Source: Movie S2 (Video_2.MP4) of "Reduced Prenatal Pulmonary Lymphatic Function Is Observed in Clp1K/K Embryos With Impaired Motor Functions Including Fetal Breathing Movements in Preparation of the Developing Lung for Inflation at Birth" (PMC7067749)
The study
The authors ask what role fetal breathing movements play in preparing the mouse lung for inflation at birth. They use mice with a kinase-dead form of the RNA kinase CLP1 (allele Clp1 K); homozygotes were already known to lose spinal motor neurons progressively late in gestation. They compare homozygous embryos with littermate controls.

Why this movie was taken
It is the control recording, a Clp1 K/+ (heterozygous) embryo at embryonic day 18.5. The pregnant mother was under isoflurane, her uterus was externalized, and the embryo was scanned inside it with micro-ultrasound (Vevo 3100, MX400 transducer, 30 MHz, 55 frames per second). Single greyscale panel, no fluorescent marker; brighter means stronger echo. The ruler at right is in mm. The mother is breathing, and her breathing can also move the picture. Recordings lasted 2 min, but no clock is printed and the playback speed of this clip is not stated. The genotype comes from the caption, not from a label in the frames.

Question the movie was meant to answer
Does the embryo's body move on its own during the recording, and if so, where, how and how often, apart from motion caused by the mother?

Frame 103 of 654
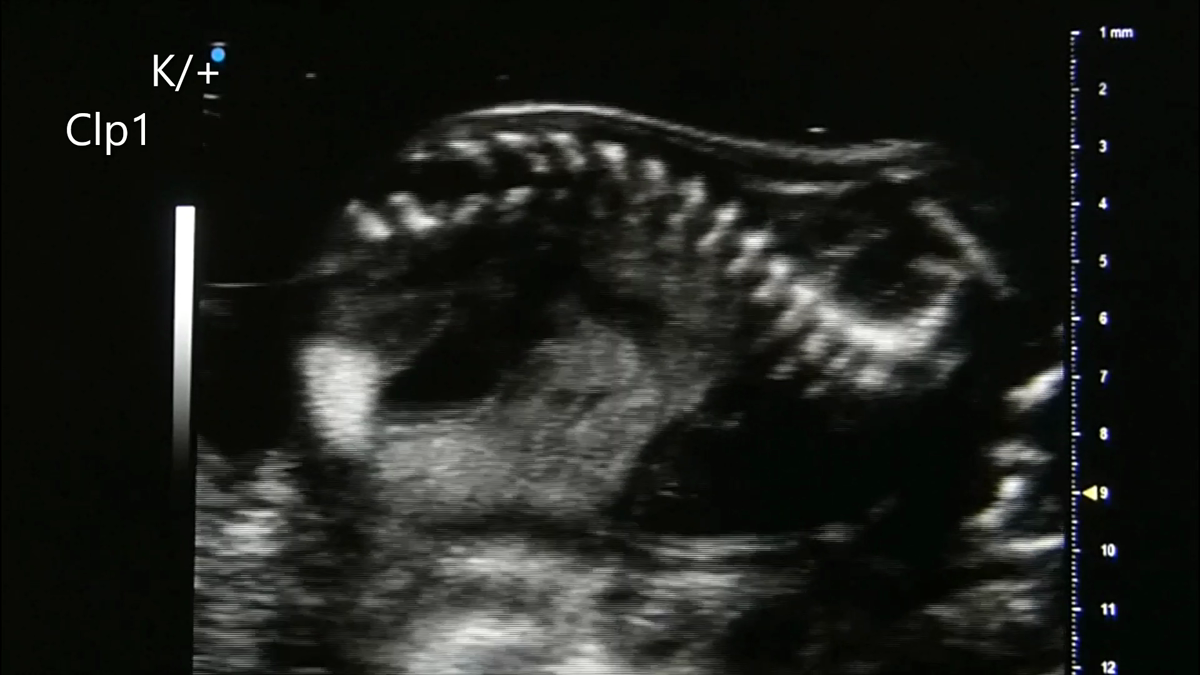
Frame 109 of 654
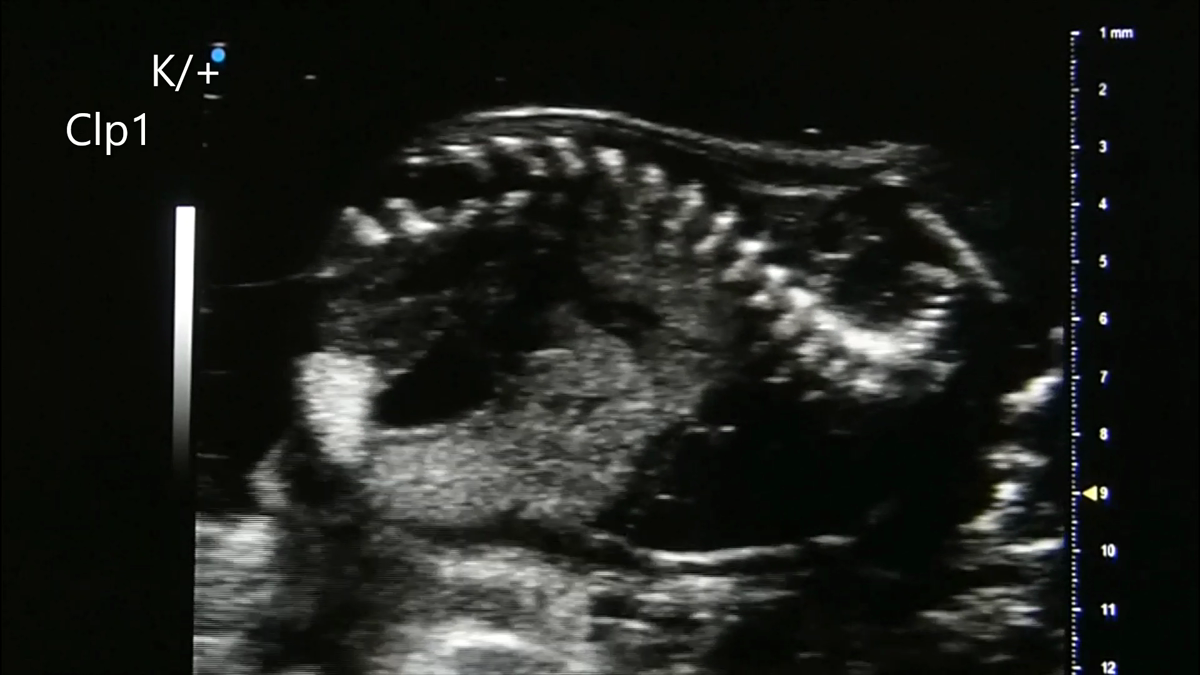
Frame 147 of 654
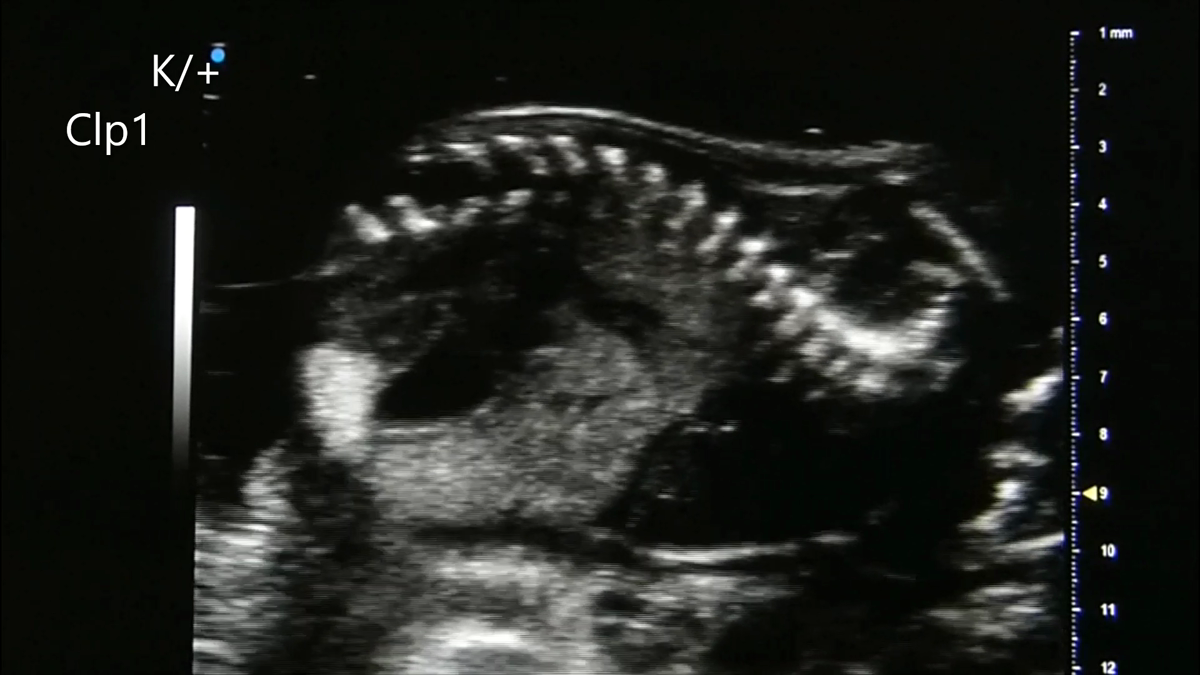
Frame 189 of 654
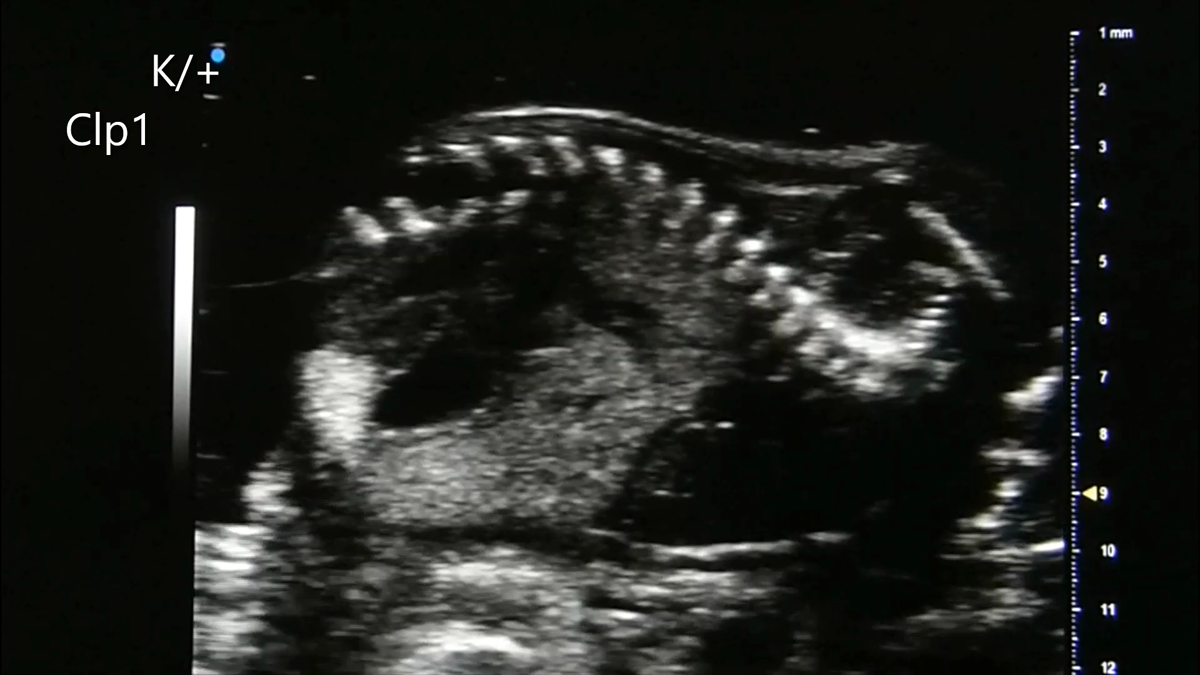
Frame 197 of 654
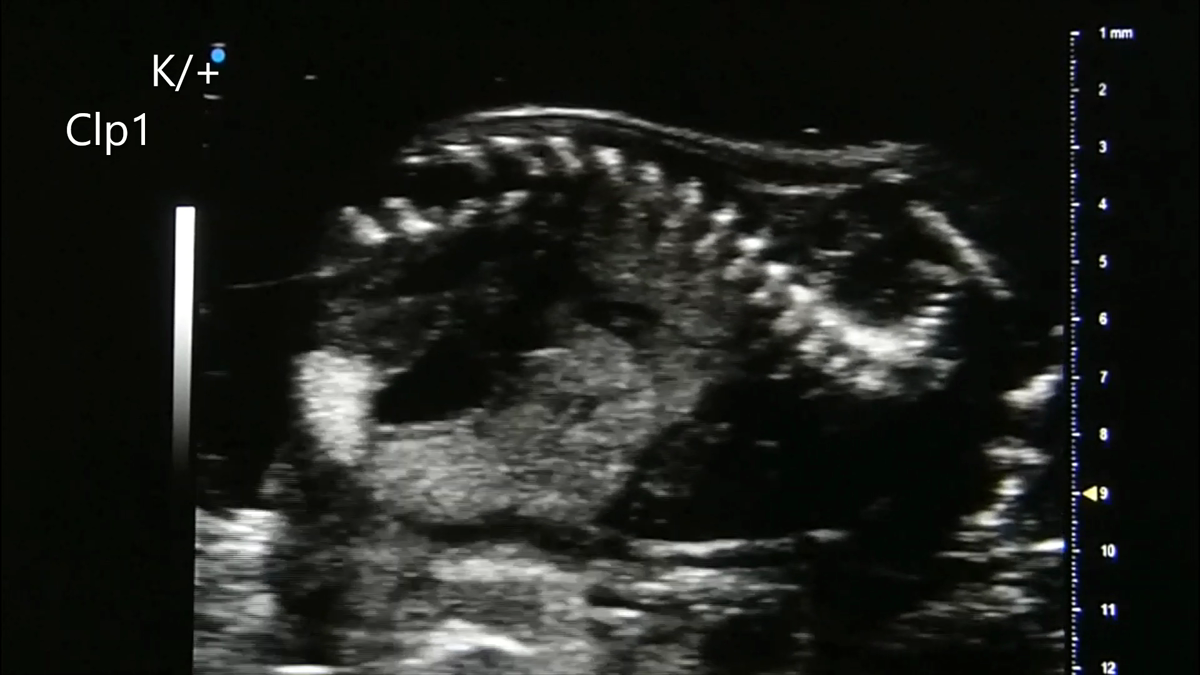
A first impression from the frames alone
Liver slides may be loosely gated by the maternal push instead of falling at random. My notes called the ten small liver slides irregular, but their timing looks more structured than that. Measured from the preceding push crest, using approximate times from the notes, the delays are about 20, 22, 20, 13, 23, 21, 14, 33, 14 and 19 frames. Six of the ten fall within 19-23 frames, and no pause between pushes holds two slides. If ten slides fell independently among fifteen pauses, never sharing one would be unlikely (about 2 percent). A refractory period or a slow fetal rhythm could also produce this. Inference: compression by the maternal breath may evoke or reset a fetal diaphragm contraction through fetal mechanosensory pathways, or the slide may be a late passive settling of the viscera. The missing slides in some pauses argue against a purely mechanical echo. This weakens timing as evidence that the slides are independently fetal.

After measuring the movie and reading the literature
Fetal liver slides not shown to follow mother's breath
Small slides at the edge of a mouse fetus's liver are real, but once those near the mother's breaths are counted (16 rather than 10) they show no reliable timing to her breathing, and they may be slow fetal heartbeats, which was not tested directly.

What cannot be settled comes first. The cause of the slides is untested: there is no M-mode, Doppler or ECG, and the mother's ventilation was not changed. All counts come from one control embryo and one K/K embryo.

The first reader proposed that the mother's breath loosely gates small slides of the fetal liver. The slides are real. The liver's right part jumps about 4.5 pixels (0.08 mm) while its left part and the spine barely move. Nine of ten listed times match my tracking within three frames.

The timing pattern does not hold up. Tracking without the reader's times gives 16 slides. Five of the six missed ones lie close to a maternal push, where large motion hides them, and missing those phases favours mid-pause delays. With all 16 there is no significant preference (p=0.37). Four of 15 pauses hold two slides, two of them without any uncertain event. A late train of six slides comes every 23.6 frames, against 21.1 for half the maternal period, so it drifts through the cycle.

Some counts go the other way. Without three uncertain slides, all near pushes, p=0.047. Five of 16 fall at 19-23 frames where 1.9 are expected, and five of the first seven at 20-23. A weak or brief locking is therefore not excluded; I put maternal triggering at about 8%.

The K/K embryo offers a comparison. Its liver border beside the heart shows 25 tugs, median interval 22 frames, with no relation to the mother's breath (24 events, p=0.88). A bright echo in the heart region moves with them. The paper says K/K made no breathing movements but had normal heart activity. I found this only after a first, coarser measurement had found nothing, and some events lie on or beside pushes.

From this I infer, at about 60%, that the control's slides are slow heartbeats: the fast intervals agree (21-26 frames) and echoes beside the liver edge change with the slide. Against it, control intervals range from 21 to 54 frames, no chamber is outlined, the first 50 frames have no clear slide, and the implied rate is well below the 206-219 per minute reported at 17.5 dpc. Small independent breathing efforts remain at about 25%.

The source paper text I read reports neither slides nor their timing. Figures 1 and 7 were opened and hold no ultrasound trace; Figures 2-6 were judged by caption only. The gating is mainly an artefact of incomplete, phase-biased detection.

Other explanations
(1) Independent small fetal breathing efforts or hiccups, about 25%. For: irregular intervals; one train shortens before the gross movement near 546. Against: similar tugs in the one K/K embryo said to make no FBM; ribs move only 0.5 px. 
(2) Maternal push triggers or resets a fetal contraction, about 8%. For: 5 of the first 7 slides at 20-23 frames, intervals 42-46 close to the maternal 43; p=0.047 with n=13. Against: p=0.37 with n=16, two slides per pause in 4 of 15, K/K phase flat (24 events). 
(3) Passive late settling of viscera, about 4%. Against: delays 1-43, none in some pauses, rise within 2-4 frames, a slide before the next push (489). 
(4) Regular about 21-frame beat with alternate beats hidden under pushes: a variant inside the cardiac 60%. Against: a synthetic 4 px shift is recovered as 2-3 px in push frames (24 of 24 frames), and crests 105 and 149 look like crests with no expected slide; a beat damped by compression is not excluded. If true, a half-cycle phase preference would arise without maternal triggering. 
(5) Tracking artefact, about 2%: two methods agree and slides are visible by eye. 
Remainder undecided.

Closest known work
Nearest opened: PMC7067749, same movie; it counts FBMs and notes heart activity but gives no slide timing. What is left as new is only a description: 16 small slides with no reliable maternal phase, in one embryo. 
PMC3951091 (passages opened): ultrasound of fetal mouse hearts under maternal isoflurane, 125 to 219 beats/min from 12.5 to 17.5 dpc; transabdominal, no liver motion or maternal phase in the passages read. 
PMC7002532 (passages opened): isoflurane lowers fetal heart rate by 32 bpm in sheep. 
PMC4990420 (passages opened): autonomous inspiratory rhythm in embryonic mouse brainstem slices. 
Niblock et al. 2020: not opened and not found; known only through PMC7067749 (mouse FBMs sporadic, clustered or rhythmic). 
PMC4146588 and PMC11611124 (abstracts only): maternal respiration affects maternal-fetal heart-rate synchronization in humans; a different claim.

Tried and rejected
My first control reading was wrong: averaged K/K liver patches showed no slides (<0.6 px away from the border patch), although a synthetic 3 px shift was recovered as about 2.1 px in 14 of 14 trials; smaller tiles then showed tugs at the heart-liver border. 
Direction of the gross movements as a test of diaphragm versus heart: inconsistent across 3 events, not used. 
Not counted: flow-only peaks at 21, 107, 151, 235, 327; wiggles of about 2 px or less at 13, 35, 41; 77 in gross-movement recovery. 
The push-locked median used for residuals may distort events near pushes, so 534, 579, 621 are uncertain. 
Two-per-cycle locking: p=0.12 (all 16), p=0.44 (late six, little power), p=0.36 (K/K). 
Could not run: rescoring K/K without events near pushes, chamber tracking, M-mode; no calls left.

